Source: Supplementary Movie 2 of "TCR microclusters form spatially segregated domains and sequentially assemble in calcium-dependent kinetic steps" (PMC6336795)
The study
The authors drop human T cells, mostly the Jurkat line, onto glass coated with anti-CD3 antibody, which triggers the TCR. They film the small clusters of receptor and signalling proteins (microclusters) that form where the cell touches the glass, and examine how their components are arranged and recruited.

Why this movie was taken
It belongs to the first set of live super-resolution recordings comparing pairs of microcluster proteins. A live Jurkat cell expresses ZAP70-Emerald (green; a kinase that binds the activated TCR) and LAT-Halo with a far-red dye, JF646 (shown red; a membrane scaffold protein that ZAP70 phosphorylates). There is no drug treatment. Imaging is TIRF-SIM (about 100 nm resolution), showing only the part of the cell close to the glass. Single merged two-colour panel; recorded at 1 frame per second, 37 °C according to the methods for the related figure. No clock or scale bar is visible in the frames supplied; time since contact with the glass is not stated.

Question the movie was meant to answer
Where and when do the ZAP70 and LAT signals appear at the contact surface, and how do they relate to each other in space and time?

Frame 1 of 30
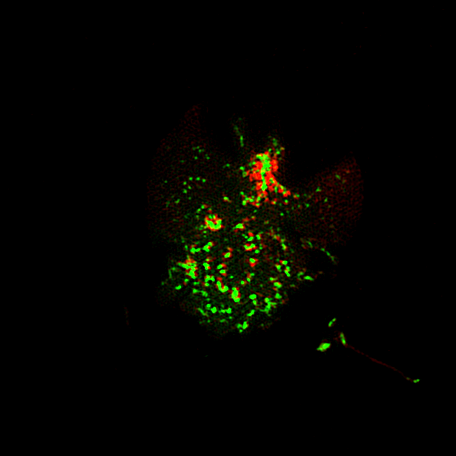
This Jurkat cell is already signalling through its TCRs, with many ZAP70 clusters on the membrane facing the anti-CD3 glass. From other work, bound TCRs are phosphorylated by Lck on their ITAMs, where ZAP70 docks through its paired SH2 domains. Active ZAP70 then phosphorylates LAT, whose tyrosines gather Grb2, Gads–SLP-76 and PLCγ1, leading to calcium and Ras signalling and actin remodelling. The movie asks whether kinase and scaffold share one cluster or occupy neighbouring domains, and which appears first.

The two proteins are closely associated but incompletely mixed. Many ZAP70 clusters have LAT against one side, with only partial overlap, and the side varies, which argues against a uniform channel shift alone. Toward the outer margin of the cluster-rich lobe, ZAP70 clusters largely lack LAT, while LAT partners are commoner inward. If the margin holds the newest contacts, LAT may arrive after ZAP70, but one frame cannot show order. Near the notch between lobes, dense LAT flanks a ZAP70 core, perhaps an older accumulation or folded membrane. The flanking lobes carry diffuse LAT and sparse, small ZAP70 puncta, so they touch the glass with little clustering. ZAP70-bearing patches outside the cell, one on a LAT-positive thread, are probably membrane left behind by retraction.

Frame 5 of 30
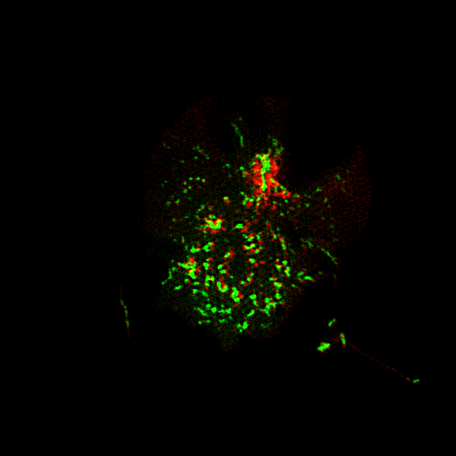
The cell is still spreading on the antibody over these roughly four seconds. The flanking lobes and the cluster-rich lobe creep outward, and a thin sheet of LAT-bearing membrane beyond the notch, barely in contact at first, broadens. The fresh membrane has almost no ZAP70 clusters yet, so the flanking lobes may hold newer contacts than the cluster-rich margin, which weakens my frame 1 use of that margin as youngest.

In the left lobe, a LAT cluster starts to form at a ZAP70 site that lacked one. At one end of a small arc of ZAP70 puncta, LAT rises about fivefold from near the membrane background, directly on the kinase, with no LAT patch seen approaching. Kinase therefore precedes scaffold here, although this ZAP70 was already bound at the start.

Most established ZAP70 clusters stay put, as expected if their TCRs are held by immobile antibody. LAT beside them is more mobile: near the centre, a LAT patch under one ZAP70 cluster slides sideways until it is nearly separate, perhaps pulled by actin or exchanging with nearby membrane.

Outside the cell, a thread that showed faint LAT gains a row of ZAP70 puncta, probably as a filopodium or fibre settles and its TCRs bind. No dense LAT clusters form there yet.

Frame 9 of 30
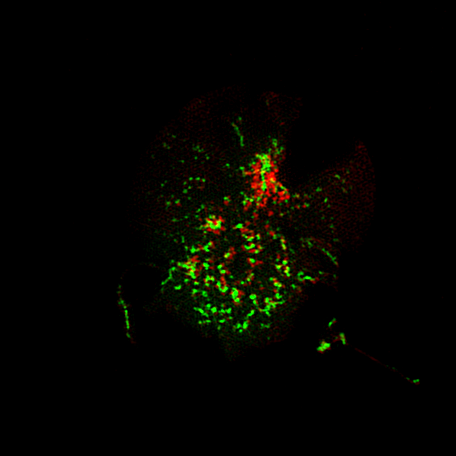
The cell keeps spreading, and LAT moves away from receptor sites that stay fixed. Both flanking lobes advance, and a few faint ZAP70 puncta appear in the recently settled left lobe without dense LAT beside them. At the end of the left-lobe arc, the LAT cluster on the ZAP70 punctum brightens until about frame 7, then slides off toward the cell interior by frame 9 while the ZAP70 keeps its place. LAT thus arrives after the kinase at this older site and leaves within seconds, as though the scaffold assembles at the receptor and is then pulled away.

In the cluster-rich lobe, ZAP70 clusters hold position while several LAT patches stretch away from them. The notch accumulation becomes more granular around its persistent ZAP70 core, and a LAT punctum with little ZAP70 creeps from it toward the cell centre. LAT assemblies can therefore outlast close contact with the kinase, probably held together by Grb2–SOS crosslinks and carried by inward actin flow. Many outer-margin ZAP70 clusters still lack LAT.

The thread beside the cell now joins a faint arc running back toward the cell body, so it is probably a settling protrusion. It is separate from the LAT-positive thread with ZAP70 patches on the far side of the lobe, which may still be a retraction remnant.

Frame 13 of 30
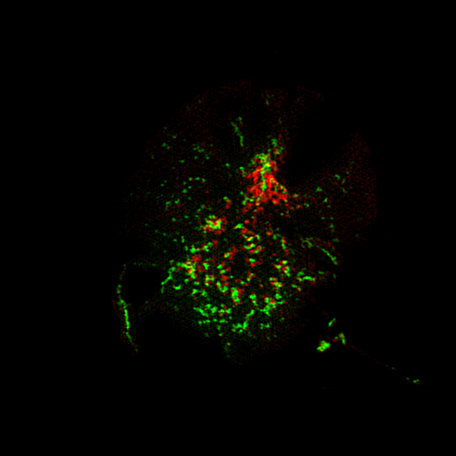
Newly settled membrane is engaging its TCRs and recruiting ZAP70 before any dense LAT clusters appear there. As the cell-body edge creeps outward, small ZAP70 puncta appear near the advancing tip of the cluster-rich lobe. ZAP70 also fills in along the arc linking the outlying thread to the cell body and lengthens along the thread, which supports a settling protrusion. The upper sheet, which arrived carrying only diffuse LAT, gains its first few ZAP70 puncta. LAT in these places is present only as faint membrane signal, so the delay probably reflects the time needed to phosphorylate and crosslink it, not its absence.

In older regions, ZAP70 clusters hold position while LAT moves inward. The LAT that left the left-lobe ZAP70 arc travels further toward the cell interior, and LAT beside a solitary ZAP70 cluster between that lobe and the notch draws out into a tail pointing inward. At the left side of the cluster-rich lobe, a LAT patch becomes more distinct beside its ZAP70 cluster, and the notch accumulation opens into a network with a LAT-rich loop. This fits adjacent scaffold assemblies under actin pull, though membrane folding could also shape the notch. A few outer-margin ZAP70 clusters now have weak LAT spots beside them, too faint to establish recruitment.

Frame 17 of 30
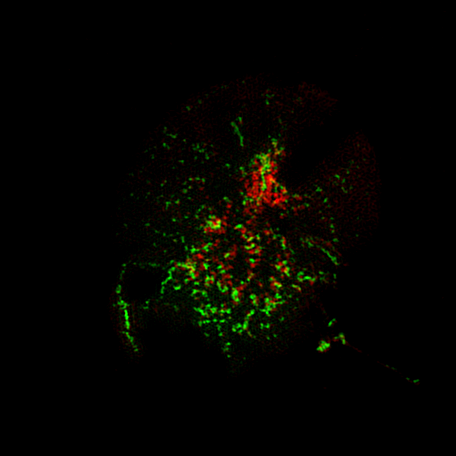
The cell is still adding contact and recruiting ZAP70 at newly settled sites. At the tip of the cluster-rich lobe, the small ZAP70 puncta become more distinct as faint membrane extends past them. In the upper sheet, puncta roughly double in number and begin to line up behind the advancing rim. More appear between the outlying thread and the cell body, and faint LAT membrane now fringes the thread, so a broader protrusion is probably settling there. None of these new sites has gained a clear LAT cluster, and most outer-margin ZAP70 clusters still lack one after about 16 seconds. Either LAT clustering takes longer than that, or these receptor sites do not yet signal strongly enough to nucleate it.

Deeper in, ZAP70 stays fixed while LAT shifts. The LAT tail beside the solitary cluster between the left lobe and the notch is now a separate patch further inward. In the left lobe, the first LAT patch to leave the ZAP70 arc fades on its way inward while another sits just inside the arc, so one receptor site may release LAT more than once. A LAT patch at the left of the cluster-rich lobe also drifts inward and breaks up. All this is consistent with actin-driven transport. The LAT loop at the notch has dispersed, so it was transient.

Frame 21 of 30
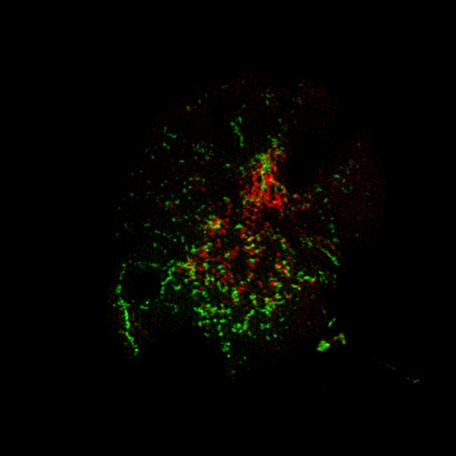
The cell keeps spreading, and its newest contacts still form ZAP70 clusters without dense LAT. At the tip of the cluster-rich lobe, distinct ZAP70 puncta now sit in membrane that was faint or absent four seconds earlier. The upper sheet, which first landed with almost no ZAP70, now carries a broken row of puncta behind its rim. A few more appear near the left lobe's edge and between the outlying thread and the cell body, while the thread's ZAP70 extends at its free end. The right flanking lobe also advances and gains its first small puncta a little behind its rim, so receptor engagement follows membrane contact there too, after a delay.

In the left lobe, one ZAP70 cluster that brightened over the first eight seconds now gains a LAT patch alongside. This is a clear case of scaffold accumulating well after the kinase, by roughly ten seconds or more.

Further in, LAT keeps reshaping around nearly stationary ZAP70. The patch beside one central ZAP70 cluster lengthens into a band along it, and LAT on the right side of the lobe partly encircles its ZAP70 partner. This probably reflects LAT crosslinking and actin pulling at the receptor domain's border. The dense notch assembly changes its mesh but persists. Most outer-margin ZAP70 clusters remain LAT-poor.

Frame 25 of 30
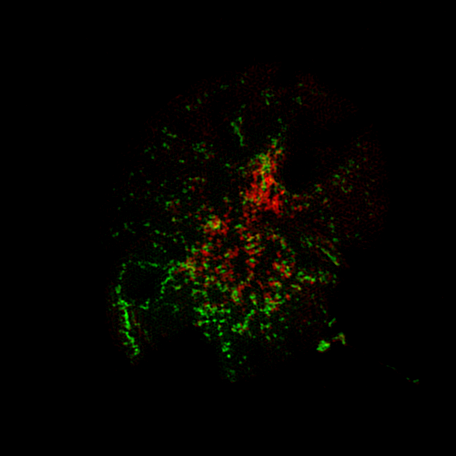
The cell keeps adding contact at its sides, and ZAP70 still clusters in the recently settled membrane without dense LAT. ZAP70 puncta become clearer at the left lobe's edge and in the upper and right sheets, a short way behind rims that still carry only diffuse LAT. The tip of the cluster-rich lobe barely advances, yet its ZAP70 puncta persist without LAT clusters. On the lobe's other flank, a sheet with diffuse LAT and a few ZAP70 puncta now reaches the outlying ZAP70 patches. Along the thread, ZAP70 thickens and the LAT fringe beside it becomes slightly clearer, probably as more of that protrusion settles.

Older left-lobe sites are now taking up LAT. A ZAP70 punctum inside the arc, LAT-poor for most of the recording, gains a distinct LAT patch beside it, so at some sites the scaffold step comes about 20 seconds or more after the kinase.

In the cluster-rich lobe, LAT continues to remodel around fixed ZAP70. LAT stretches inward from one ZAP70 cluster low in the lobe and curves around another, whereas the band beside the central cluster loosens. So LAT bands are temporary arrangements, not steadily growing structures. The notch mesh partly closes into denser strands, one reaching inward, as would fit actin pulling or membrane folding; its ZAP70 core stays put.

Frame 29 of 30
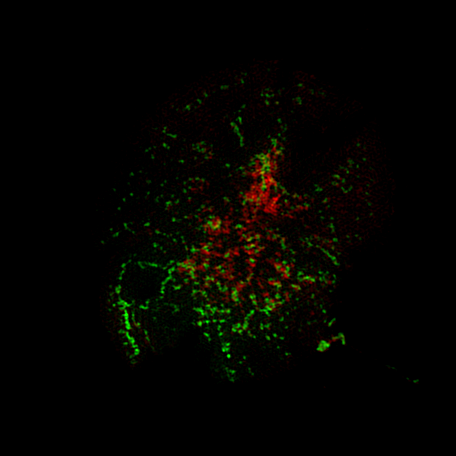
The cell is still widening its contact, and membrane that first arrives with only diffuse LAT goes on to recruit ZAP70. Beside the outlying thread, the strand seen mainly as a faint LAT fringe now carries distinct ZAP70. More puncta appear at the left edges and in the upper sheet. The right sheet creeps outward with diffuse LAT and almost no ZAP70 at its very rim, while puncta fill in behind it, so TCR engagement again trails contact. Faint signal also appears in the dark gap between thread and cell body, probably as membrane there comes down onto the glass.

ZAP70 puncta at the lobe tip, first seen about 16 seconds ago, still lack dense LAT. Older left-lobe puncta, however, continue to gain LAT patches. The second step is therefore visible, but its delay varies widely between sites.

In older membrane, LAT keeps rearranging around fixed ZAP70. The inner strands of the notch assembly gather into a compact mass while its ZAP70 core stays put. LAT patches in the lobe look fainter and more fragmented, yet total LAT there stays nearly constant, so the patches are probably spreading out and not being lost. ZAP70 there has fallen to about 40% of its starting signal, through bleaching, release from receptors, or both.

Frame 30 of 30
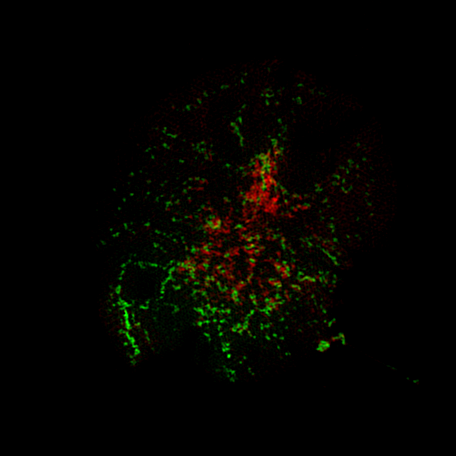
The system barely changes over this last second. Nearly every ZAP70 cluster, from the outlying thread to the lobe tip, keeps its place and outline, as expected if its TCRs are pinned by antibody, although individual ZAP70 molecules could still exchange unseen. The compact LAT mass at the notch persists around its ZAP70 core, and LAT still lies against or partly around ZAP70 in the older lobe. Fine LAT texture shifts slightly, but no more than frame-to-frame noise, so the slower displacements over several seconds are the safer evidence that LAT is mobile.

The lobe-tip and thread ZAP70 sites end the movie without dense LAT. Kinase and scaffold thus occupy adjoining, partly overlapping domains, and ZAP70 clusters first in new contacts. That LAT will later join these particular sites remains an inference, drawn from the left-lobe puncta that held ZAP70 from the start and gained LAT during the recording.

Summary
Anti-CD3 on the glass engages the T cell's TCRs. In other work, Lck then phosphorylates them, ZAP70 docks, and ZAP70 phosphorylates LAT, which crosslinks into signalling assemblies. Here the cell was already signalling at 0 s, with LAT patches beside many inner ZAP70 clusters and around a ZAP70 core at the notch.

Over 29 s the contact grew about 1.7-fold, and new ZAP70 puncta formed behind its advancing edge. A faint outlying thread became ZAP70-rich by 8 s and thickened as membrane settled around it. The lobe tip gained puncta by about 10–12 s, and the upper sheet filled with them from about 12 s on. These sites stayed poor in dense LAT, although membrane there carried diffuse LAT. In the left lobe, ZAP70 puncta that began LAT-poor gained LAT at different times.

Established ZAP70 clusters did not measurably move over 4 s, probably because antibody pinned their receptors. LAT was more mobile: patches stretched or broke away from ZAP70, about two thirds of the measurable shifts pointed inward, and a looser inner network remained by 24–29 s, probably through actin flow and assembly turnover. The notch LAT passed through mesh and loop forms and shifted inward past its fixed ZAP70 core, then gathered into a compact mass at its inner end.

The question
The movie answers this largely, but not with one lag. In space the answer is clear: ZAP70 and LAT occupy adjoining, incompletely overlapping domains, with dense LAT mainly inward and ZAP70 alone toward young margins (frames 1, 9, 17 and 30). Published work describes the same separate receptor and signalling domains, with ZAP70 recruited before LAT (PMC7870797).

In time, ZAP70 clusters first at new contacts (thread, frames 1–9; lobe tip, frames 11–21; upper sheet, frames 9–29). LAT follows at older sites. Of 17 ZAP70 puncta that were LAT-poor at the start, 9 gained LAT, against 11 of 62 nearby control spots. On one left-lobe punctum LAT rose in place within about 6 s, with none seen drifting in, then slid off inward. Others gained LAT only after about 16–24 s. Because these puncta already held ZAP70 at 0 s, such times are minimum delays. No lobe-tip punctum formed during the movie had gained a LAT cluster by its end.

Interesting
1. ZAP70 outlines a contact gap between the thread and cell body (closed by about frame 17). Faint signal appears inside the gap from about frame 22, which fits an arched membrane coming down. Receptors may engage best along the rim of such an arch, or ruffles may press there. The pattern is clear, but its cause is uncertain. Imaging ZAP70 with a membrane dye and F-actin, or by interference reflection, would test this.

2. Inner ZAP70 dims to about 40% of its starting signal, notably at the large cluster at the lobe's upper left, while total inner LAT hardly changes. Activated ZAP70 is described as released from the TCR to reach its substrates (PMC7949058), so it may be leaving ageing receptors while crosslinked LAT survives. My confidence is low: ZAP70 peaks on patches outside the cell also dim, which points to bleaching, although LAT-rich sites lose somewhat more ZAP70 than LAT-poor sites of similar brightness. Bleach-corrected tracking of cluster age, FRAP and acute ZAP70 inhibition would help.

3. The notch holds a persistent LAT mass larger than its ZAP70 core. It could be folded membrane, docked LAT vesicles or an older signalling assembly. Its persistence is clear, but its identity is not. A membrane marker, a vesicle marker such as VAMP7, and phospho-LAT staining would separate these possibilities.

